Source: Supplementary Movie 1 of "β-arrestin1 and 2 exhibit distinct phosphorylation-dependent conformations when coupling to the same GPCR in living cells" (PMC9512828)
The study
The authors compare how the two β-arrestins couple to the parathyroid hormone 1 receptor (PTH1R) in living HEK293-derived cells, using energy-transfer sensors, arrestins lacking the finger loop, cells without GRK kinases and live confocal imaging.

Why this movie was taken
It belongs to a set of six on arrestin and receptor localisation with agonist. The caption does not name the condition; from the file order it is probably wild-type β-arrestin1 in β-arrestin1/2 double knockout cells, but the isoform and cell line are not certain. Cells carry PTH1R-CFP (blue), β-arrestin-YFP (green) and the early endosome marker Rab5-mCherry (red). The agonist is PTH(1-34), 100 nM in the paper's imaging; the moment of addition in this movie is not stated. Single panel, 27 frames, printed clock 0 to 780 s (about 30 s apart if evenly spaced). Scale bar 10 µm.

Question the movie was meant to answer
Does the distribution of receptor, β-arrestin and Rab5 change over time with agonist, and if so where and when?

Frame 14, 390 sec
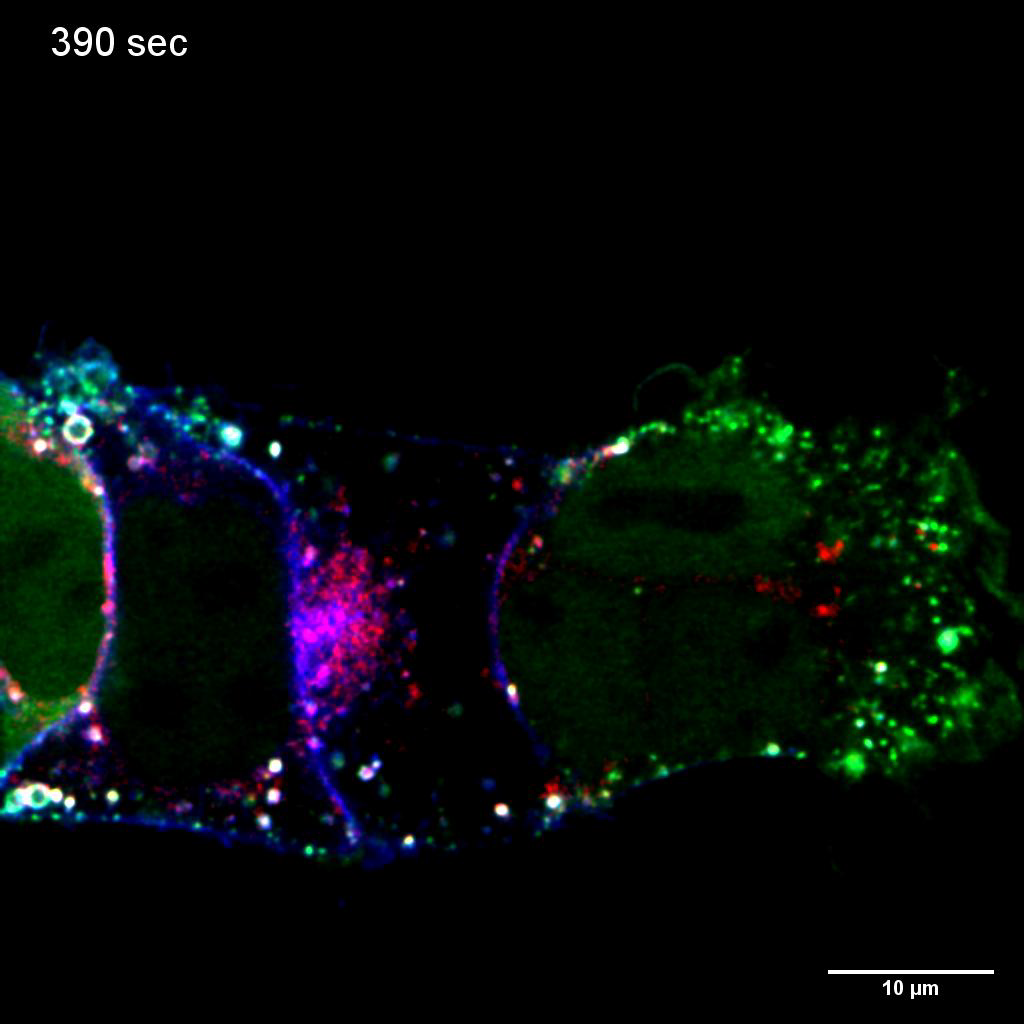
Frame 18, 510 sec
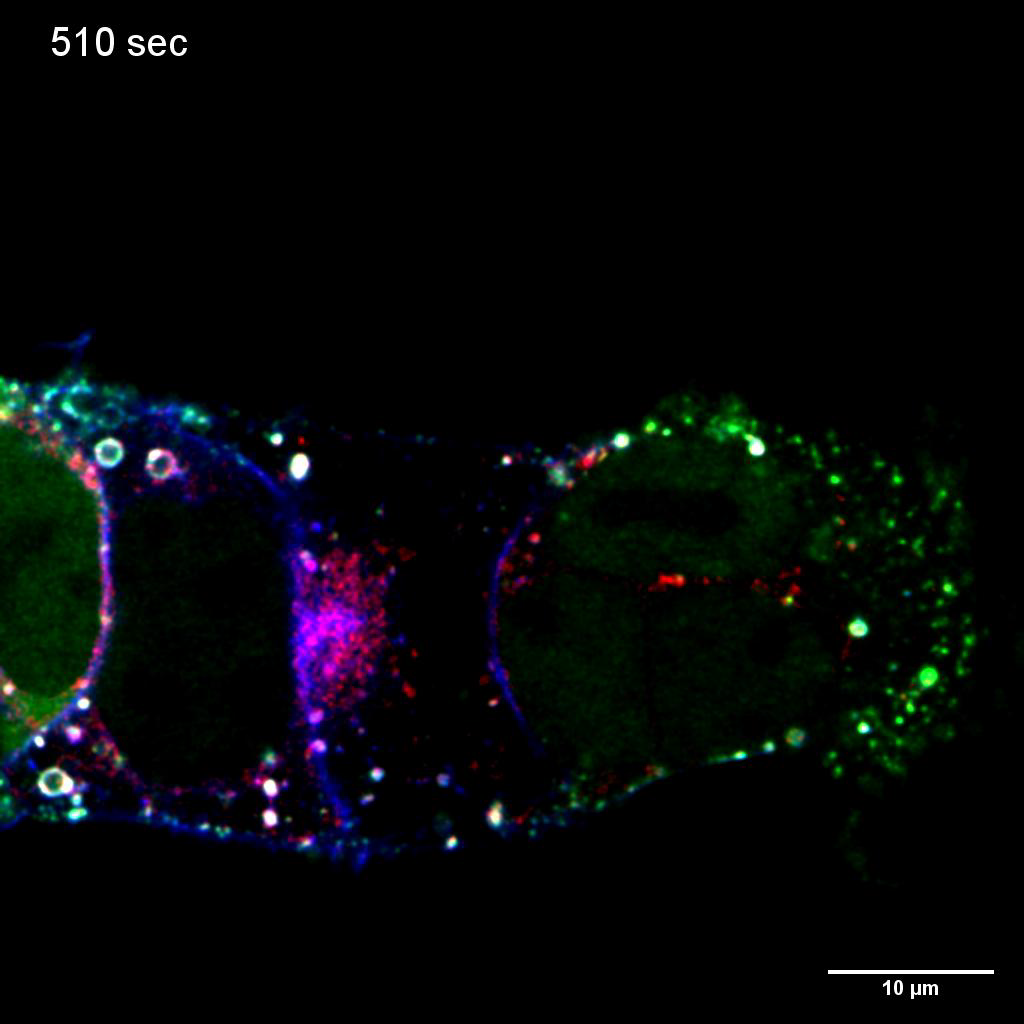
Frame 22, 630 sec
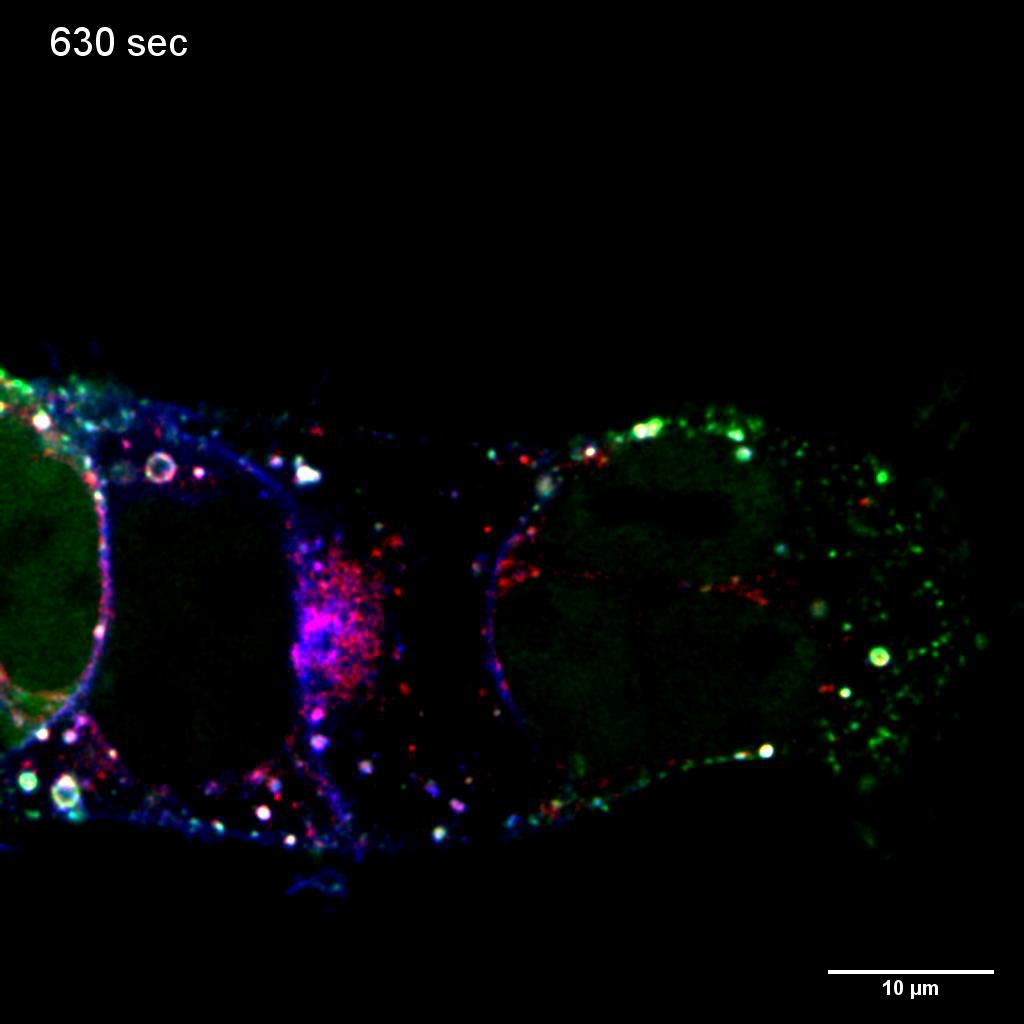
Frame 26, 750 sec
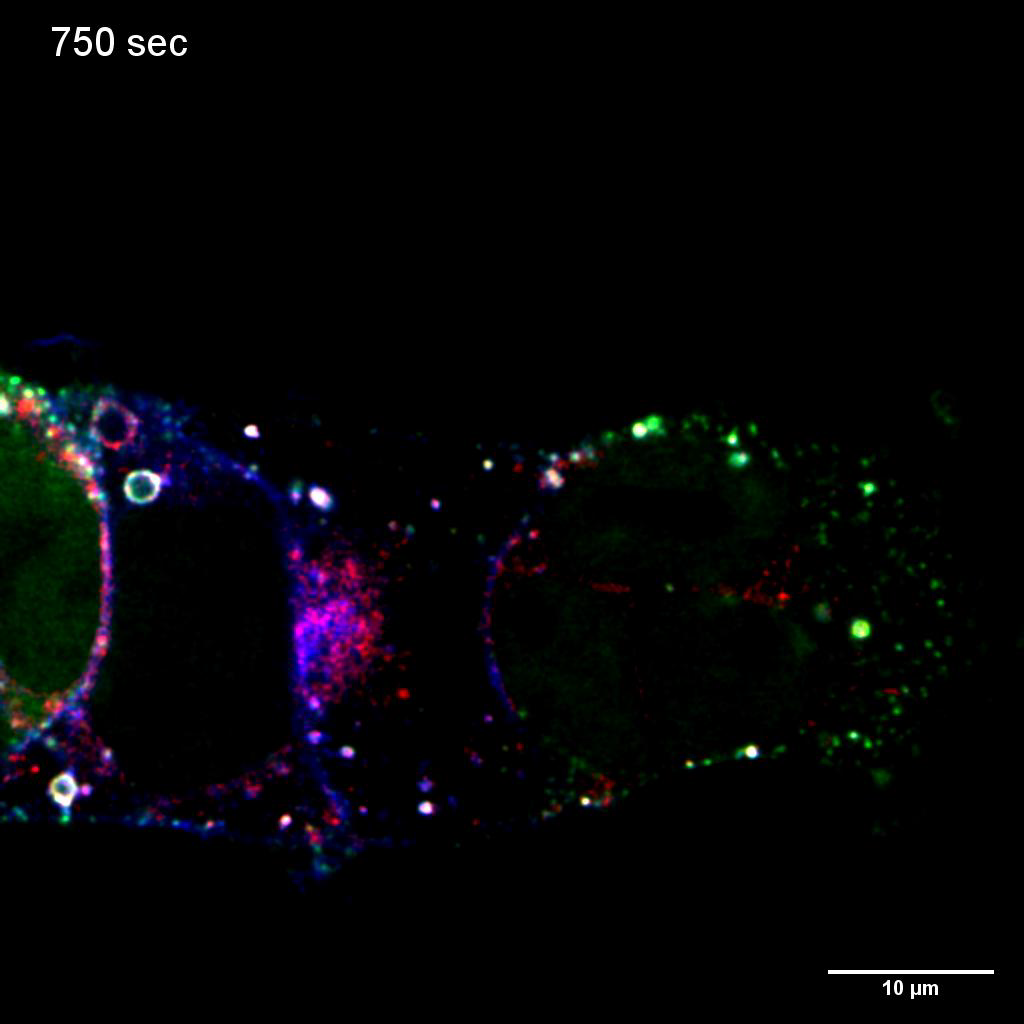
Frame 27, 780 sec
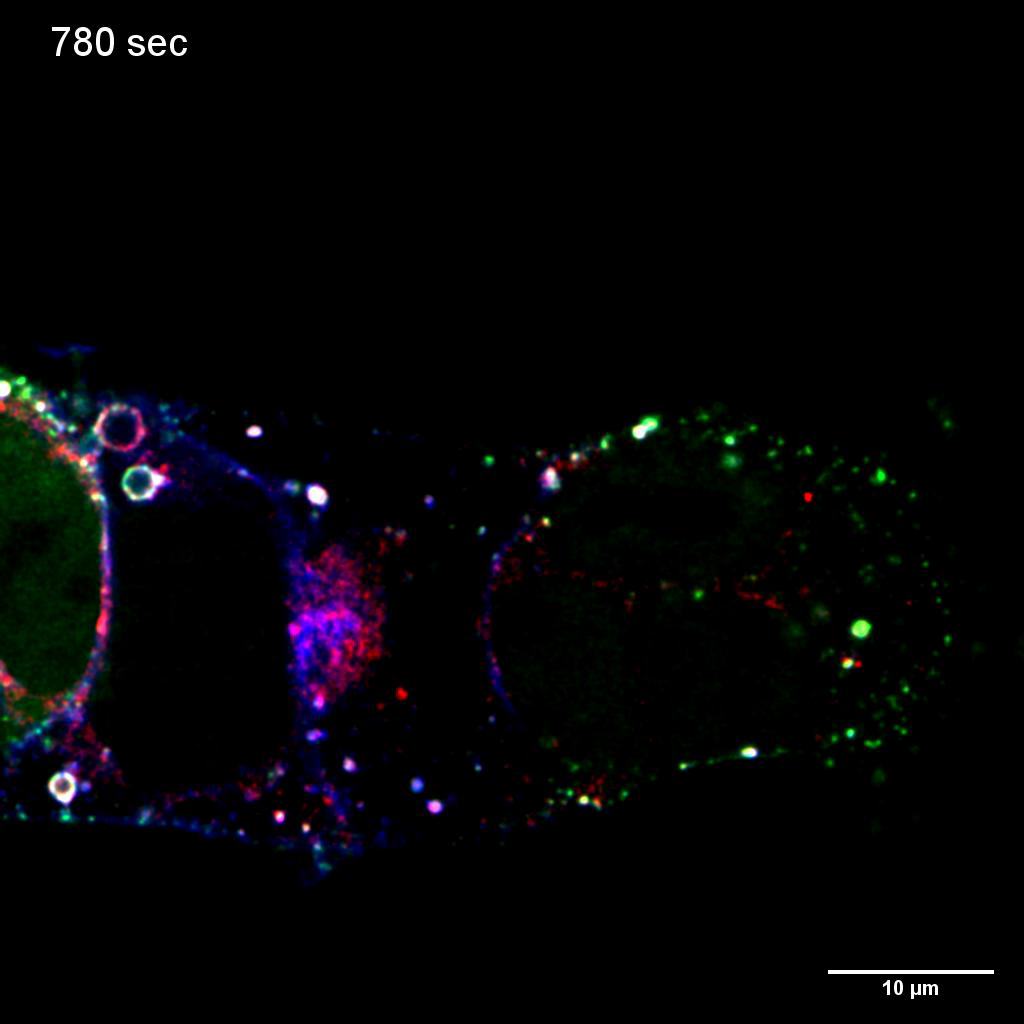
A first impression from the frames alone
Two triple-positive endosomes seem to lose Rab5 while keeping receptor and arrestin. The upper-margin body shows all three markers at about 450-600 s. From about 630 s it stays in place at similar size, but mainly as receptor plus arrestin with little Rab5. The more central body carries all three at 510 s and from 540 s persists for minutes as a faint receptor-arrestin disc with almost no Rab5. Earlier notes read the second as defocus. Defocus should dim all markers together, so preferential Rab5 loss would suggest maturation (Rab5-to-Rab7 conversion is known for other cargo) with the arrestin complex still attached. Display clipping of a weak Rab5 signal is the main alternative.

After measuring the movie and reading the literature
One of two endosomes dims preferentially in Rab5
Of two internal compartments said to drop the early-endosome marker Rab5 while keeping receptor and arrestin, one faded in all three colours at once, and the other lost red Rab5 signal more than the other two, but whether Rab5 really left or the compartment tilted out of the imaged plane cannot be told from this movie.

No z-stack or Rab7 marker exists for this movie, so whether Rab5 truly left an endosome cannot be decided. What can be checked is whether red fell more than the other colours. It did in one of the two bodies named, and clearly in one of six that I followed.

After PTH, receptor and arrestin enter Rab5-positive endosomes. The first reader proposed that two of these then lose Rab5 while keeping receptor and arrestin.

The central body does not. Between 510 and 540 s Rab5 fell ninefold, receptor 7.6-fold and arrestin at least fourfold. Rab5/receptor barely changed, and at matched arrestin brightness red was not reduced in most later frames. A crisp ring became a dim blob that also jumped. This meets the reader's own refutation test: it left the plane or was replaced.

The upper-margin body partly does. Rab5 fell from about 170 to 28-40 and receptor from about 165 to 58-85 by 660-750 s, so Rab5/receptor halved, but receptor was not kept intact. Arrestin looked stable partly because half its pixels had been saturated. In pixels matched for arrestin, red fell about 2.5-fold while receptor fell 10-35% until 750 s; in pixels matched for receptor, red fell two- to threefold and was already down at 600 s, when the receptor was still bright. Neighbours C and D kept red, excluding bleaching. The dimming central body kept its ratio, so dimming alone need not mimic this. Against shedding: all colours dimmed, then rose and fell together; a small off-centre Rab5 spot persisted; and a left-cell ring, when dim, also lost some red relative to receptor, though not to arrestin. Genuine Rab5 shedding (about 45%) and a shift to a Rab5-poor part of the endosome (about 40%) remain close.

The other five movies gave four comparable tracks and no clean repeat. Large Rab5/receptor falls were rare in the main movie (3 of 20 tracks), and the two viewed were tracking errors.

The paper plots receptor-arrestin co-localisation over time, and receptor-Rab5 only before and at 15 min; it follows no single endosome. The nearest opened paper saw PTH1R-Rab7 proximity rise over 30 min by BRET but no receptor in Rab7 endosomes by microscopy. Rab5 replacement itself is well known. What would be new, arrestin outlasting Rab5 on a PTH1R endosome, rests on a single ambiguous body.

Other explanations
1. For A, patchy Rab5 plus change of plane: about 40%, evidence above.
2. Display clipping alone. For: 67-77% of pixels in the end-cell nuclear region are zero in red; green saturates. Against: matched unclipped pixels still lose red in A but not in B. About 5% as sole cause for A; it exaggerates the look of both bodies.
3. mCherry bleaching. Against: bodies C and D keep red. Below 2%.
4. Object swap or fission (Rab5 vesicle leaving or other body arriving). For: B's jumps; a small red-positive spot beside A at f24-26. Against for A: continuous track, 8 px step. About 15% for B (overlaps plane exit), below 10% for A.
5. Genuine Rab5 shedding for B. Against: proportional fall with receptor. About 5%.

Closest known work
Nearest opened: PMC13244458. PTH1R with Rab5/Rab7/Rab11 in HEK293 after PTH(1-34): Rab5 BRET plateaus within 30 min, Rab7 BRET rises steadily, no receptor-Rab7 co-localisation by microscopy in fixed cells. Same: receptor, agonist, question of leaving Rab5. Differs: population or fixed cells, no single-endosome Rab5 loss, no arrestin on the same body. What would be left as new is only arrestin still on one PTH1R endosome as its Rab5 falls, n = 1 and unproven.
PMC9437850 (opened): summarises sustained PTH-PTHR-beta-arrestin complexes in early endosomes; no Rab markers in the passages returned.
PMC7239660, PMC11914609, PMC11584181 (not opened, abstracts): Rab5 replaced by Rab7 in endosome maturation; no GPCR-arrestin cargo in the abstracts.
PMC4065388 (not opened, abstract): live tracking of virus cargo with Rab5 and Rab7.

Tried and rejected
Bleaching: rejected (C and D). First verdict that A was mainly a focus and display artefact: weakened after the missing matched-pixel test was run on B, C, D, E and F, since B dimmed without red loss. Universal clipping law (red always falls faster when dimming): not found; frame-to-frame slope 0.4, IQR -0.17 to 0.85, residual sd 0.58 ln units. Against A: its R/B change (about -0.7 ln) is only slightly beyond one sd of that one-step scatter, though sustained. Against A too: receptor loss, co-variation, residual red focus, and E's partial red loss. In E and F, haze from nearby membrane is included in the matched pixels because no background was subtracted there. First static R/B table included the scale bar in one bin and that bin was discarded. E at f26-27 is contaminated by neighbours and was not used. Sizes from clipped frames are not true sizes.

